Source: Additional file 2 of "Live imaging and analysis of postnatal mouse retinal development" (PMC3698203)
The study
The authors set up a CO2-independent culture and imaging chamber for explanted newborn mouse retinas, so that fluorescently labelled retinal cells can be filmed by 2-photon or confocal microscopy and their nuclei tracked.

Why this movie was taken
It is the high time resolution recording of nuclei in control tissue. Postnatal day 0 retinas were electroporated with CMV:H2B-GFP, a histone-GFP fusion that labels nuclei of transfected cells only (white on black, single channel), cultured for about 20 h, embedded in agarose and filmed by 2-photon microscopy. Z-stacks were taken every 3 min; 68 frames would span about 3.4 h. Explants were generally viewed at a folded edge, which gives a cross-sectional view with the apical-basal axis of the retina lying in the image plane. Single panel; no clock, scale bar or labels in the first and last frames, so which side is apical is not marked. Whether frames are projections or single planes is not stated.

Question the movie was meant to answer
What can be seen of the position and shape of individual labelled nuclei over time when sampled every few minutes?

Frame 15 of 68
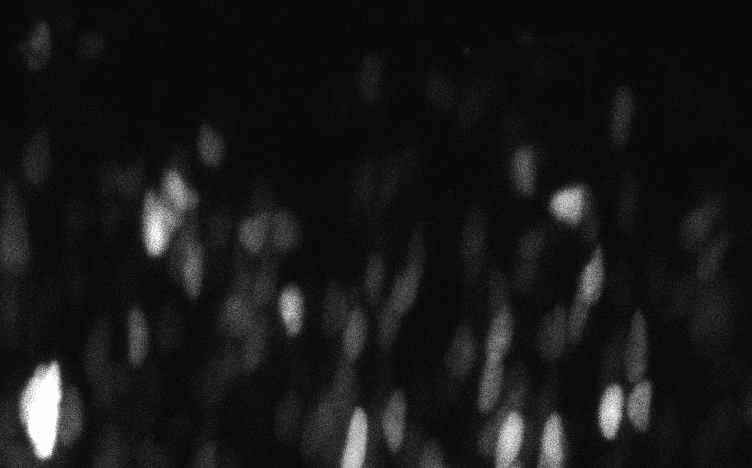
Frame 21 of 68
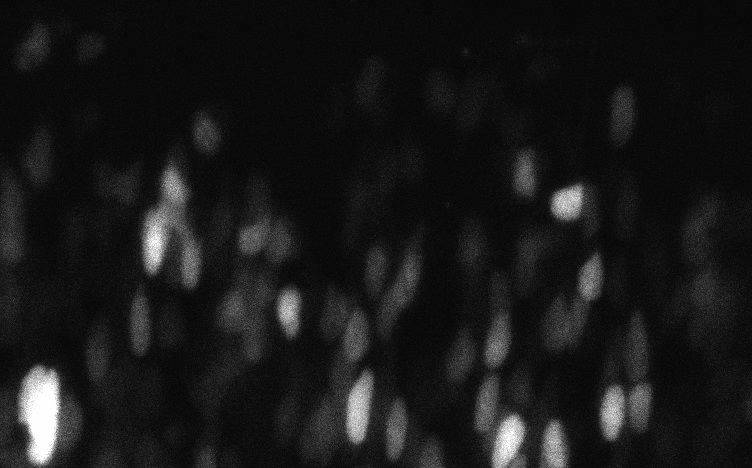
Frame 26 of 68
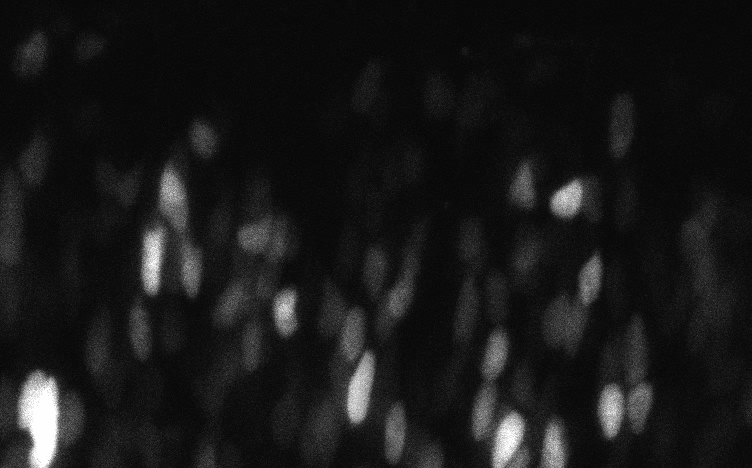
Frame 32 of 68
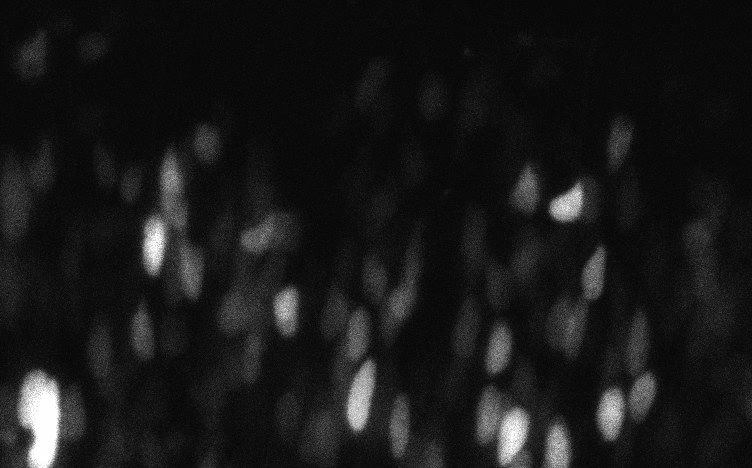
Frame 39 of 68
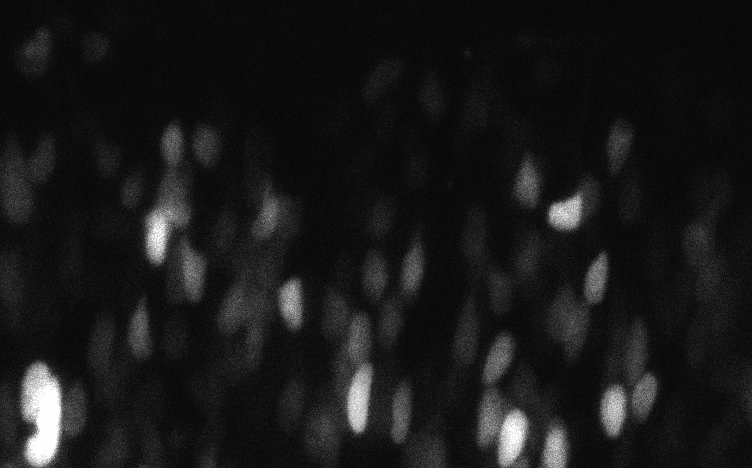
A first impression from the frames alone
One deep nucleus rises fast, sinks back slowly in steps, then rises again. Seen: this nucleus moves about half to three-quarters of its length toward the sparse (probably apical) side by about frame 25. It gives back a large part of that by about frames 51-55, mostly in two steps (about 27-29 and 42-51) with a long plateau between. It then climbs again at about frames 57-65 to nearly its previous peak. The notes treat these as separate jostles, but the whole track looks like a sawtooth with quick rises and a slower return. Established: in the neonatal mouse retina, postmitotic photoreceptor nuclei make fast dynein-driven apical moves and slower returns. Inference: this cell may be repeating such a cycle without reaching the apical surface or dividing. A progenitor in G2 would be expected to make one lasting apical run. Caveat: a dimmer slim nucleus overlaps it around frames 55-60, but by frames 63-67 it stands apart, so the second rise seems real.

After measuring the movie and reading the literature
A deep nucleus bobs up, down, and up
One labelled nucleus deep in a newborn mouse retina rises about one nuclear length, sinks back by about half a length and rises again without dividing, but it sinks about as fast as it rises the second time, so the fast-up, slow-down cycle suggested for it is not borne out, and the cause and cell type remain unknown.

The nucleus is a bright, slim one in the deep dense zone of a newborn mouse retina. The top of the picture is very probably apical: the paper calls upper nuclear tips apical and mitoses in its companion material happen at the top.

What could not be tested comes first. The movie has one channel and is a projection, so cell type, cell-cycle phase, motor and depth movement are unknown. One test failed: I suspected that neighbours push this nucleus, but surrogate tests found no significant coupling with any of 13 other tracked nuclei (best p=0.08; adjacent nucleus p=0.17).

What is seen. Following upper and lower edges separately, after removing a few pixels of drift, the nucleus climbs about 62 px (one nuclear length) from frame 14 to 25, sinks about 20 px by frame 30, creeps up 11-15 px by frame 41, sinks about 30 px by frame 48, rests until frame 56 and climbs about 36 px to nearly its first peak. The lower edge is free of the dim nucleus overlapping above, so the second rise is its own. No division is seen. Swings of half a nuclear length occur in 1 of 14 tracked nuclei, this one; at a quarter length the adjacent nucleus joins it, 2 of 14. It is therefore a large mover here, not a typical one.

What is not seen is the sawtooth. One of two rises is clearly faster than the sinks (9.6 px per frame, against 3.7 and 4.0). The second rise (4.5, then 2.7) is not clearly faster, and after frame 25 the top speed is slightly higher downward. Two results lean the other way: whole-track speeds are modestly faster upward, and 11 of 14 tracks skew to fast upward steps, about p=0.06 in a hand-picked sample.

Meaning. The nearest paper, PMC8356022, shows repeated rapid apical movements of mouse rod nuclei, but at 0.3 per 1,000 min, about an hour each. Two in about two hours would be exceptional, and with the paper's typical pixel size the second rise falls below its speed threshold. Erratic two-way interphase movement is published for P0 mouse and zebrafish retina. I favour that general kind of movement at about 50%, inferred, with photoreceptor cycling, a hesitant progenitor and passive pushing about 15% each.

The source paper does not trace this nucleus, but plots other nuclei reversing without marked mitosis at 30-min sampling. What is left as new is one 3-min trace. Tracking in the original stacks with photoreceptor and cell-cycle reporters would decide.

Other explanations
(a) Repeated photoreceptor-type rapid apical translocation: about 15%. For: same species, near age; published events start at a wide range of depths; first rise about 0.3-0.4 micron/min if the paper's 0.15-0.2 micron/px holds for this rescaled movie (assumption), just in the published range. Against: published rate 0.3 rapid events per 1,000 min, about 1 h each, so two in about 2 h in one nucleus would be exceptional; second rise about 0.17-0.24 micron/min, below the 0.3 threshold; sinks as fast as the second rise. Identity untested.
(b) Progenitor in late S or G2 with hesitant apical starts and mitosis after the movie: about 15%. For: slim nucleus; some G2 apical runs in P0 slices follow stochastic movement. Against: it ends no higher than at frame 25; no mitosis by frame 67. Untested.
(c) Passive displacement by neighbours as the main cause: about 15%. For: the adjacent nucleus rises (frames 30-41), sinks (41-56) and rises (61-66). Against: not significant, and the adjacent nucleus follows.
(d) Artefact (drift, stack shift, overlap, out-of-plane motion): about 5%. Both edges and length (59-69 px) stay consistent. Against dismissing it: peak brightness falls from about 230 to 180 and recovers to 222, so some out-of-plane movement is possible.

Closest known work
Nearest: PMC8356022 (opened): mouse rod nuclei at P1-P7 make repeated rapid apical translocations and slower basal drift, probably passive. Same: species, near age, explant, repeated two-way movement without division. Differs: identified rods, 10-min sampling, rare events of about 1 h, clear up/down asymmetry.
PMC6139133 (opened): P0 mouse progenitors, erratic G1 movement and directed G2 apical runs. Same: P0 mouse retina. Differs: slices, Fucci reporter.
PMC2791877 (opened): zebrafish retinal nuclei at 2-5 min sampling, mostly stochastic with brief persistent runs. Same: reversals at similar sampling. Differs: species and stage.
PMC7538155 (abstract opening only): nuclear crowding in zebrafish retina.
Left as new: only one 3-min trace of a large reversal in an unidentified P0-P1 nucleus.

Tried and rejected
Threshold centroid: replaced by edges, as the border and dim neighbour bias it. Drift, duplicate frames and stack shifts as causes: rejected. Neighbour coupling: my first reading leaned on lagged r=0.53 and position r of about 0.6; surrogates give 0 of 13 significant for velocity (p 0.08-0.85) and p 0.25-0.33 for position, so it is withdrawn as shown. Population fast-up/slow-down skew: 11 of 14 tracks skew to fast upward steps (sign test about p=0.06), which leans towards the reader; tracks are hand-picked, some match poorly (NCC down to 0.53), and one upper nucleus does the opposite. S5 swing counts: depend on linking gate, not used.

